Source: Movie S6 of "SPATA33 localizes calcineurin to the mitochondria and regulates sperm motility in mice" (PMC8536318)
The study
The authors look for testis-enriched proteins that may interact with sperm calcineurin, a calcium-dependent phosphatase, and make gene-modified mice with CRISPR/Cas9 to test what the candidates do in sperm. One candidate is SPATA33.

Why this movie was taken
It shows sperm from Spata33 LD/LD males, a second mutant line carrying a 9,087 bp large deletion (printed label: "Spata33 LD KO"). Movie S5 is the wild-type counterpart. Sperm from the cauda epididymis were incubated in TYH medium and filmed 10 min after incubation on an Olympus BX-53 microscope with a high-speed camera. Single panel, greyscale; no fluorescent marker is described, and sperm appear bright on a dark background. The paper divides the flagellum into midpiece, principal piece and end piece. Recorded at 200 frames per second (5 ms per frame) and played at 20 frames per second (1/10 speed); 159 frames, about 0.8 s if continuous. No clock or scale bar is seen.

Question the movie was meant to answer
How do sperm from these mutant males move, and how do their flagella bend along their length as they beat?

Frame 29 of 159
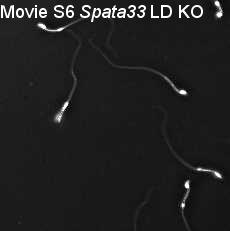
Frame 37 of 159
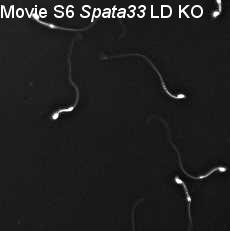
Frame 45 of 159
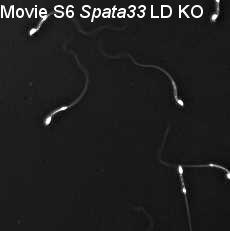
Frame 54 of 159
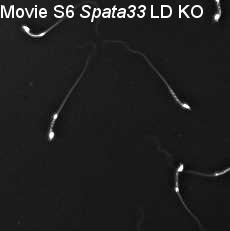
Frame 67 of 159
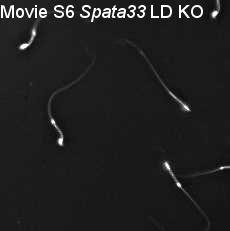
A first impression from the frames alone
Cells turn away from the side of the fixed neck curve, and the turn flips when the neck flips. The notes treat the steady neck curve as local stiffness. It also seems to predict steering. Upper left and left (after its roll near frame 57) have necks curved clockwise from tail to head, and both turn counterclockwise, by very roughly 90 degrees. Upper right turns gently clockwise while its neck is counterclockwise (frames 29-64), counterclockwise after the probable roll (68-98), then clockwise after the next (109-122). The first lower right cell swings counterclockwise with a clockwise neck (28-45), and the second lower right cell turns back clockwise with a counterclockwise neck (81-100). This suggests one handed, asymmetric waveform in which the neck set opposes the mean bend of the tail, with rolling cancelling the turn. Angles are read by eye from sampled frames and the sample is small.

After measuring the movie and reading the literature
Mouse sperm turn away from their neck bend
In five mutant mouse sperm with reportedly stiff midpieces, body turning was opposite to the neck bend in 10 of 11 stretches, but heterozygous control sperm do much the same (6 of 7), and published work on one-sided beating and rolling already accounts for it.

Two tests the claim needs are missing or negative. Rolls could not be verified, because the head hook is unresolved. And the S6 swimming path itself does not significantly follow the rule (8 of 11 stretches, p=0.15). What is established concerns body orientation in five cells.

A mouse sperm that beats more to one side swims in an arc, and rolling onto its other face reverses the arc. The first reader proposed that in Spata33-null sperm the side of the neck curve predicts the turn. I traced all five readable cells and measured neck angle, bend of the next stretch of tail, and body orientation.

In 10 of 11 stretches of constant neck side, the tail axis, measured without the neck, turned the opposite way; shuffling the neck record in time gives this with p=0.007. The upper right cell flips both signs three times. The left cell has a clockwise neck after frame 58 and turns about 105 degrees counterclockwise. Exceptions matter: the first lower right cell turns with its neck in frames 1-30, and the upper left neck is not fixed but swings about 160 degrees within beats. The relation also fades in windows shorter than a beat.

Is the neck the cause? Neck and principal-piece bend are mirror partners (r -0.80). Tail bend follows turning more closely in beat-length windows (0.79), and once it is held constant the neck explains nothing (partial r -0.06). Yet by simple sign, tail matches turning in only 8 of 11 stretches, and tail bend shares a trace with the axis. So cause is inferred, not shown.

No mutant specificity appears. Heterozygous sperm show opposition in 6 of 7 stretches (path 7 of 7), the other mutant line in 8 of 9 (p=0.06), and the wild-type movie in 3 of 4, too few to decide.

The source paper reports inflexible midpieces and lower velocities and draws a one-sided mutant waveform; I found no mention of turning, rolling or neck side. The ingredients are published: in free-swimming mouse sperm, orientation and asymmetry set clockwise or counterclockwise arcs and a roll reverses them (PMC4354980); in tethered mouse sperm the mean shape curves one way in the midpiece and the other in the principal piece (PMC8159377). Together they predict this rule.

I read the finding as a real but ordinary tendency, seen in a new genotype. Whether a locked midpiece prolongs one-sided turning remains open: 0.8 s and five cells cannot decide it.

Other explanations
1. The stiff, set neck itself steers mutants (about 10%). For: S6 sign rule 10/11, better than tail sign 8/11. Against: 6/7 in heterozygous S3; no neck effect at 16 frames once tail bend is fixed.

2. Geometry or chance in few cells (about 15%). For: 5 cells, window sensitivity, S6 path test not significant (p=0.15). Against: shift null p=0.007 with a neckless axis, UR's three flips, S3's path test 7/7.

3. Flow or contact (under 5%). Against flow: L turns CCW from frame 58 while LR2 turns CW (72-129). Contact not excluded where LR1/LR2 and UR/LR2 cross.

4. Splices or repeats: frame differences are smooth, 1.6-2.8, no zero or jump.

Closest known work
Nearest: PMC4354980 (opened), free-swimming mouse sperm: beat asymmetry sets the sense of circular paths, left/right cheek orientation fixes CW or CCW, and one roll reverses it. Differs: orientation read from the head, not the neck; not Spata33 mutants.

PMC8159377 (opened), tethered mouse sperm: mean shape concave anti-hook in the midpiece, pro-hook in the principal piece (one KO outlier), citing Woolley 2003 on ventral neck bending. Differs: no free turning.

PMC7136151 (opened), Kif9 mutants: asymmetric, mostly pro-hook stall, circular swimming. Differs: another gene; no neck-side analysis in passages read.

PMC8387022, PMC8249298 (abstracts only): rolling lets asymmetric beats progress; planar asymmetric beats give circles.

Left as new: only the neck-side/turn-side pairing measured in five Spata33 LD/LD sperm, which I found stated in no paper in this form.

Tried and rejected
- Head path as heading: no correlation (r=0.14). Centroid path: 8/11, p=0.15 in S6.
- First tracing run lost UL under the title and slipped to the bead in L; redone with hand anchors and a text mask. LR1 re-anchored.
- Neck as independent predictor: not supported in S6.
- Mutant specificity: not supported, given S3.
- Head hook for true side: not attempted; heads are a few saturated pixels. Rolls therefore unverified.
- Some S3 and S5 cells dropped or truncated where traces slipped at crossings.

